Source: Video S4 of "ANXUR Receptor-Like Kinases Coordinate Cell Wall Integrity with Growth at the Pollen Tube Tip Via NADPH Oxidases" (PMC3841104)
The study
The authors grow Arabidopsis pollen tubes in vitro and study how receptor-like kinases at the cell surface (ANXUR), NADPH oxidases, reactive oxygen species and calcium relate to tube growth and cell wall integrity, using mutants, over-expression lines and fluorescent sensors.

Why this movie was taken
It shows a growing wild-type pollen tube expressing HyPer, a genetically encoded, YFP-based hydrogen peroxide sensor located in the cytosol. Three panels show the same tube: top, emission at 500-540 nm after excitation at 488 nm (F488, green); middle, the same emission after excitation at 405 nm (F405, green); bottom, the ratio F488/F405 in false colour. The ratio rises with hydrogen peroxide, but HyPer is also pH sensitive, and the ratio can rise when pH rises. No colour key is shown in the frames. Confocal imaging, one frame every 3.26 s, 0 to 91.28 s on the printed clock. Scale bar 5 µm.

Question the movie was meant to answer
How is the HyPer ratio distributed along a wild-type pollen tube, and does it change over time?

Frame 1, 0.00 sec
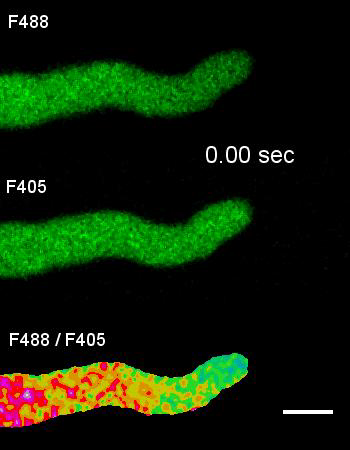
The system is one Arabidopsis pollen tube, a single cell that elongates only at its dome. In growing pollen tubes generally, actin-guided vesicles deliver membrane and soft pectin wall to the apex while turgor stretches it, and the flanks stiffen behind. Secretion must keep pace with expansion or the tube bursts. Other work suggests that ANXUR receptor kinases help coordinate this, acting with plasma-membrane NADPH oxidases and a tip-focused calcium signal. The oxidases release superoxide into the wall; it becomes hydrogen peroxide, some of which can re-enter the cytosol. HyPer there tests whether peroxide is graded along the cell and whether it fluctuates during growth.

The tube already has a longitudinal gradient: HyPer's ratio appears lowest in the apical dome and rises through the subapex into the shank. With no colour key, the raw signals supply the direction: F488 emission weakens toward the tip while F405 emission stays more even, so less sensor there is in the 488-excitable state. This could mean less cytosolic peroxide at the apex, but a more acidic apex, reported in other growing pollen tubes, would look the same. The fine mottling is probably mostly pixel noise. The bends record earlier changes of growth direction; one frame cannot show the current growth rate.

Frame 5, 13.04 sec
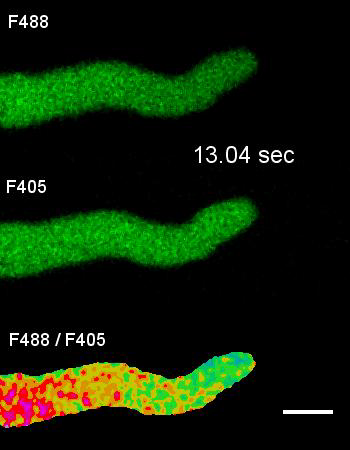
The tube is growing while keeping its gradient: the dome advances about 0.6 µm in 13 s (roughly 2.5-3 µm/min), while the bends behind it stay put. This fits expansion confined to the apex, with the shank wall already fixed. HyPer's ratio stays lowest in the newly made apical region, so the cell apparently rebuilds this zone as the tip moves on, as expected if ion transport or redox turnover is tied to the growing apex.

The ratio also varies along the whole tube. It rises modestly over the first 7 s, then drops by 10 s, leaving the low zone reaching farther back into the subapex. F488 emission dims while F405 changes little. A real swing in peroxide or pH is possible, but HyPer usually takes minutes to become reduced, so a drop within about 3 s along the tube fits a pH shift or unsteady 488 nm excitation better. One excursion cannot establish an oscillation. High values at the extreme edge are probably low-signal or motion artefacts.

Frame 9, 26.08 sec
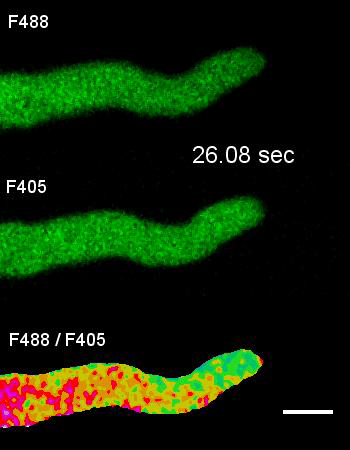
The tube keeps extending at its dome, adding about 0.7 µm in 13 s (roughly 3-3.5 µm/min), perhaps slightly faster than before, although the difference is near measurement error. The bends behind stay fixed, so wall yielding is still confined to the apex, and secretion is evidently keeping pace because the dome advances without swelling or bursting.

HyPer's ratio stays lowest in the apical region and dips further there at 16-20 s. It then recovers to about its starting level, and by 26 s intermediate values reach forward through the subapex. The shank rises with it, but by only about a third as much. The gradient thus travels with the tip while its depth varies. Apical F488 emission brightens by about 15% during the recovery while F405 emission stays nearly steady, so more of the sensor there has become 488-excitable. Rising pH or rising peroxide could do this; brighter 488 nm light could lift the whole tube, but would not favour the apex. The high values at the extreme tip come and go between frames, which argues against a stable peroxide patch. This second modest swing does not yet show a regular oscillation.

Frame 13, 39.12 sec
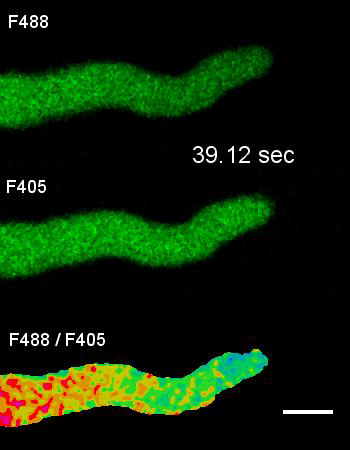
The tube elongates a little faster as cytosolic HyPer shifts further toward its low-ratio state. The dome adds about 0.9 µm in 13 s (roughly 4 µm/min), nearly all of it by 36 s before it slows, and it neither swells nor bursts, so wall yielding and secretion still keep pace.

The ratio falls along the whole tube at once by 29 s. It then deepens in the apex, reaching its lowest level so far at 33 s, while the shank drifts down more gradually until 39 s and its highest values thin out. Unlike the earlier dips, this one has not recovered by the end of the interval. F488 emission dims, most clearly toward the tip, while F405 emission stays nearly steady, so this is not simply sensor loss.

Uniform dimming of the 488 nm light would lower the ratio by the same fraction everywhere, so it cannot explain the larger apical fall. Acidification strongest near the apex is a good guess: in other Arabidopsis tubes proton influx at the tip lags growth by about 4 s [PMC5853864], and this low arrives during the quickest extension. One coincidence is weak evidence. Falling peroxide would require unusually fast HyPer reduction, and bleaching may add the slow drift.

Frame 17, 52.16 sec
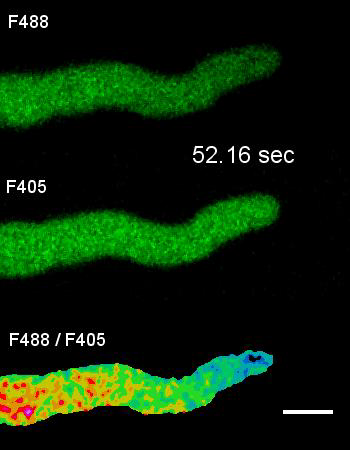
The tube keeps growing while its apical cytosol moves to the lowest HyPer ratio so far. The dome advances about 0.75 µm in 13 s (roughly 3.5 µm/min, similar to the last interval within error), without swelling, so wall delivery still matches expansion even as the ratio falls. The growing end has by now turned gently, by a little over 10° since the start, toward the tube's overall axis, so new wall has probably been added slightly more on one flank of the dome.

The fall is uneven. HyPer's ratio wavers in the apex from 42 to 49 s, by little more than its usual scatter, then drops along most of the tube by 52 s. The apex loses about a fifth of its ratio in 3 s and the shank about a tenth. F488 emission fades there while F405 emission holds. The dark apical patch still contains sensor, so its ratio has probably fallen below the display range or cutoff, and the cytoplasm is not missing.

Unsteady 488 nm excitation or bleaching may contribute to the part shared by the whole tube, but the stronger apical decline suggests a local component, perhaps acidification; falling peroxide remains unproven. The irregular swings do not establish an oscillation.

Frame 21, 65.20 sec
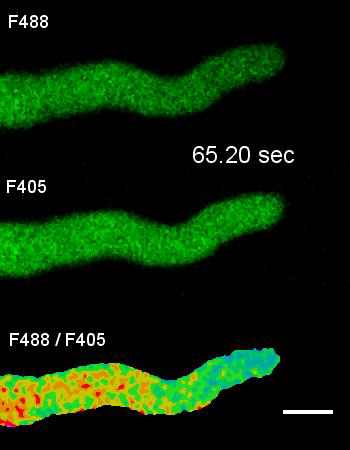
The tube's apical cytosol recovers part of the way from its deepest low while the dome keeps extending, though more slowly: about 0.4 µm in 13 s (roughly 2 µm/min, against about 3.5 before). The dome neither swells nor bursts, so wall supply still matches expansion.

HyPer's ratio begins to recover just behind the tip at 55 s, stays very low at the tip itself through 59 s, and by 62-65 s reaches a more even, moderately low level. The shank rises with it, but by only a few percent against nearly 20% in the apex, and the oldest part of the shank in view loses some of its highest values. Apical F488 emission brightens by nearly a fifth while F405 emission does not change, so the sensor itself is shifting state. Apex and shank move in the same direction by such different amounts that unsteady 488 nm light alone is a poor explanation, which strengthens the case for a change centred on the apex. Partial realkalinization, with less proton entry or more export as growth slows, is a guess; a peroxide rise is also possible. One slowdown cannot link ratio to growth, but the tip-low gradient persists.

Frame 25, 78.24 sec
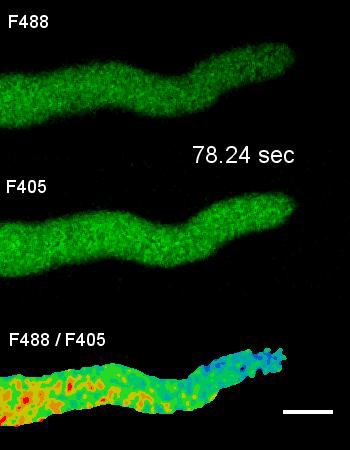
The tube grows in a burst while its cytosolic HyPer ratio swings up and then down again. The dome adds about 1 µm in 13 s (roughly 5 µm/min, the fastest interval so far), most of it between 65 and 75 s, before slowing by 78 s. It becomes slightly narrower and more pointed without bursting, as expected if wall yields fastest at the very tip, so secretion still keeps pace.

HyPer's ratio first rises through the apex until 72 s. It then falls there by about a quarter at 75 s, with a smaller drop in the shank, and by 78 s the low zone reaches past the subapical bend while the shank loses many high values. F488 emission dims while F405 emission holds, so sensor has not been lost; the ragged tip in the ratio is a low-signal cutoff.

A drop this fast again favours pH over peroxide, though dimmer 488 nm light could contribute along the shank. It comes during or just after the quickest growth, as the low at 33 s did. That suits proton entry that follows expansion by a few seconds, as measured in other Arabidopsis tubes [PMC5853864], and such a delay would also let the ratio keep rising while growth was picking up. Deep lows near 20, 33, 52 and 77 s are unevenly spaced, so they do not show a regular oscillation.

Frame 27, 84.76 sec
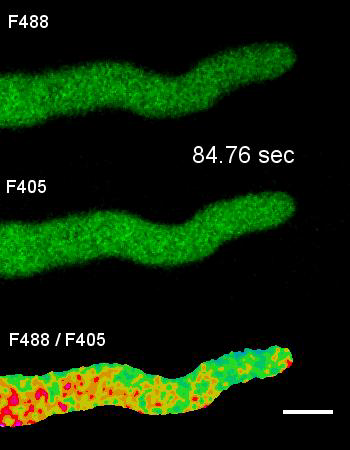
The tube slows sharply while HyPer swings back toward its high-ratio state. The dome gains only about 0.1-0.2 µm in 6.5 s and changes from pointed to blunter, without bursting or drawing back. This is probably a brief growth pause after the burst, and the blunter dome suits wall that is no longer yielding fastest at its very tip.

The ratio begins to rise along the whole tube by 81 s, with the apex still lowest, then climbs by about a quarter in the apex by 85 s and by less than a tenth in the shank. Apical F488 emission brightens by about a third over the two frames as F405 emission dims slightly, as expected if the sensor itself shifts state. Proton removal could do this quickly; peroxide is also possible, since HyPer oxidizes faster than it is reduced. Brighter 488 nm light could add to the tube-wide part of the rise.

Slower growth again accompanies apical recovery, as at 55-65 s, so that link gains plausibility. The tip-low gradient persists, but shallower; the high patch at the extreme edge remains doubtful.

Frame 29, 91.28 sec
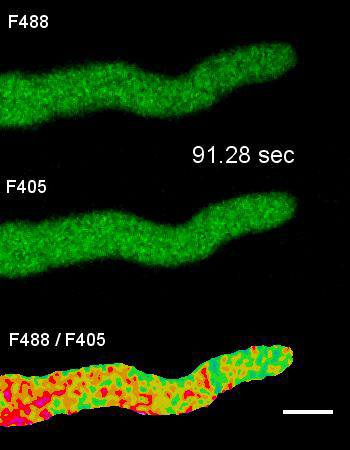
The tube continues its near-pause while HyPer holds its recovered ratio in the apex and shifts a little further toward its high-ratio state behind it. The dome gains no more than about 0.1 µm in 6.5 s, close to measurement error, and stays intact.

The ratio climbs in the shank by 88 s, then through the subapical bend by 91 s, while the apex rises little more. F488 emission brightens slightly while F405 emission stays nearly steady. This broad rise fits cytosolic alkalinization or peroxide accumulation, but stronger 488 nm light could also contribute. The apex is now back at or slightly above its ratio in the first seconds, which argues against bleaching as the main cause of the earlier lows. The shank, however, remains about a tenth below its start, because its F488 emission has dimmed more than its F405 emission; that slow drift could be bleaching or a real decline. The edge patch has largely gone by 88 s, supporting an artefact, and the narrow high and low bands at the bend appear in one frame only.

Across the movie the tube grew about 4.5 µm (roughly 3 µm/min) and kept its tip-low gradient while the ratio fluctuated. A second slowdown with a recovered ratio is suggestive, but neither a regular rhythm nor peroxide as the cause is established.

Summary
A pollen tube elongates by delivering membrane and soft wall to its dome, where turgor stretches it; other work suggests that ANXUR, NADPH oxidases and calcium help match wall supply to expansion. This tube advanced about 4.5 µm in 91 s (roughly 3 µm/min) while its older bends stayed fixed, so expansion was confined to the apex, and it neither swelled nor burst. Growth was uneven: quickest near 26-36 s and 65-75 s, slow near 55-65 s, and almost paused from 81 s.

HyPer's ratio was low in the apex and higher in the shank from 0 s, and this gradient moved forward with the tip. Its level fluctuated: the apex dipped at 16-20 s, fell again by 33 s, reached a deep low at 52 s, partly recovered by 62-72 s and dropped once more at 75-78 s. The shank moved with it at the same moments, but only about a quarter to a third as much. From 81 to 91 s the ratio rose along the whole tube as extension nearly paused; the apex regained its starting level while the shank stayed about a tenth below its own, leaving a shallower gradient. F488 emission faded most at the tip during the lows while F405 emission held, so the sensor was still there but less of it was 488-excitable. Shifting pH probably contributes to the fast swings.

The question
The movie answers this partly. For distribution, the answer is fairly clear: the HyPer ratio is lowest in the apex and rises toward the shank, as seen at 0, 26, 52 and 78 s and, more weakly, at 91 s. It also changes over time, falling deeply at 52 and 78 s and rising by 91 s. The swings involve the whole tube at once, so unsteady 488 nm excitation may add to them, but it cannot explain why they are several times larger at the apex. The uneven spacing does not establish an oscillation. A pH sensor in Arabidopsis pollen tubes also shows a higher pH in the shank than at the tip, with fluctuations tied to growth [PMC7224221], so pH alone could give this pattern. Without a pH control, the movie cannot show whether peroxide, pH or both make the gradient and its changes, and one tube cannot show what is typical.

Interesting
1. The apical ratio seemed to follow growth, in the opposite direction, by about 3-7 s: lows at 33, 52 and 75-78 s came during or just after quicker growth, and recoveries came with the slowdowns at 55-65 and 81-91 s (correlation about -0.7 with the tip tracked in F405, about -0.5 in F488). Proton influx at the tip lags growth by about 4 s in other Arabidopsis tubes [PMC5853864], so proton entry may track expansion here. Confidence is low to moderate: one tube, few events and rates near measurement error. Longer recordings of many tubes, with cross-correlation of ratio and growth rate, would test it.

2. The apical ratio fell by about a fifth to a quarter within about 3 s at 52 and 75 s, faster than HyPer is usually reduced. This suggests acidification, with moderate confidence, since excitation noise could contribute. The peroxide-insensitive, pH-responsive control SypHer, imaged under the same conditions with laser power monitored, would separate these; if SypHer repeats the swings, pH or the optics explains them.

3. The tube is wavy, and its growing end turned by a little over 10° toward the tube's overall axis during the first 50 s, then held that direction. The bends lie about 7 µm apart, roughly two and a half minutes of growth, so the growth site may wander slowly from side to side. The turn is clear, but a rhythm is a guess. Longer movies with a marker of apical secretion or active ROP would test whether the growth site shifts before each turn.

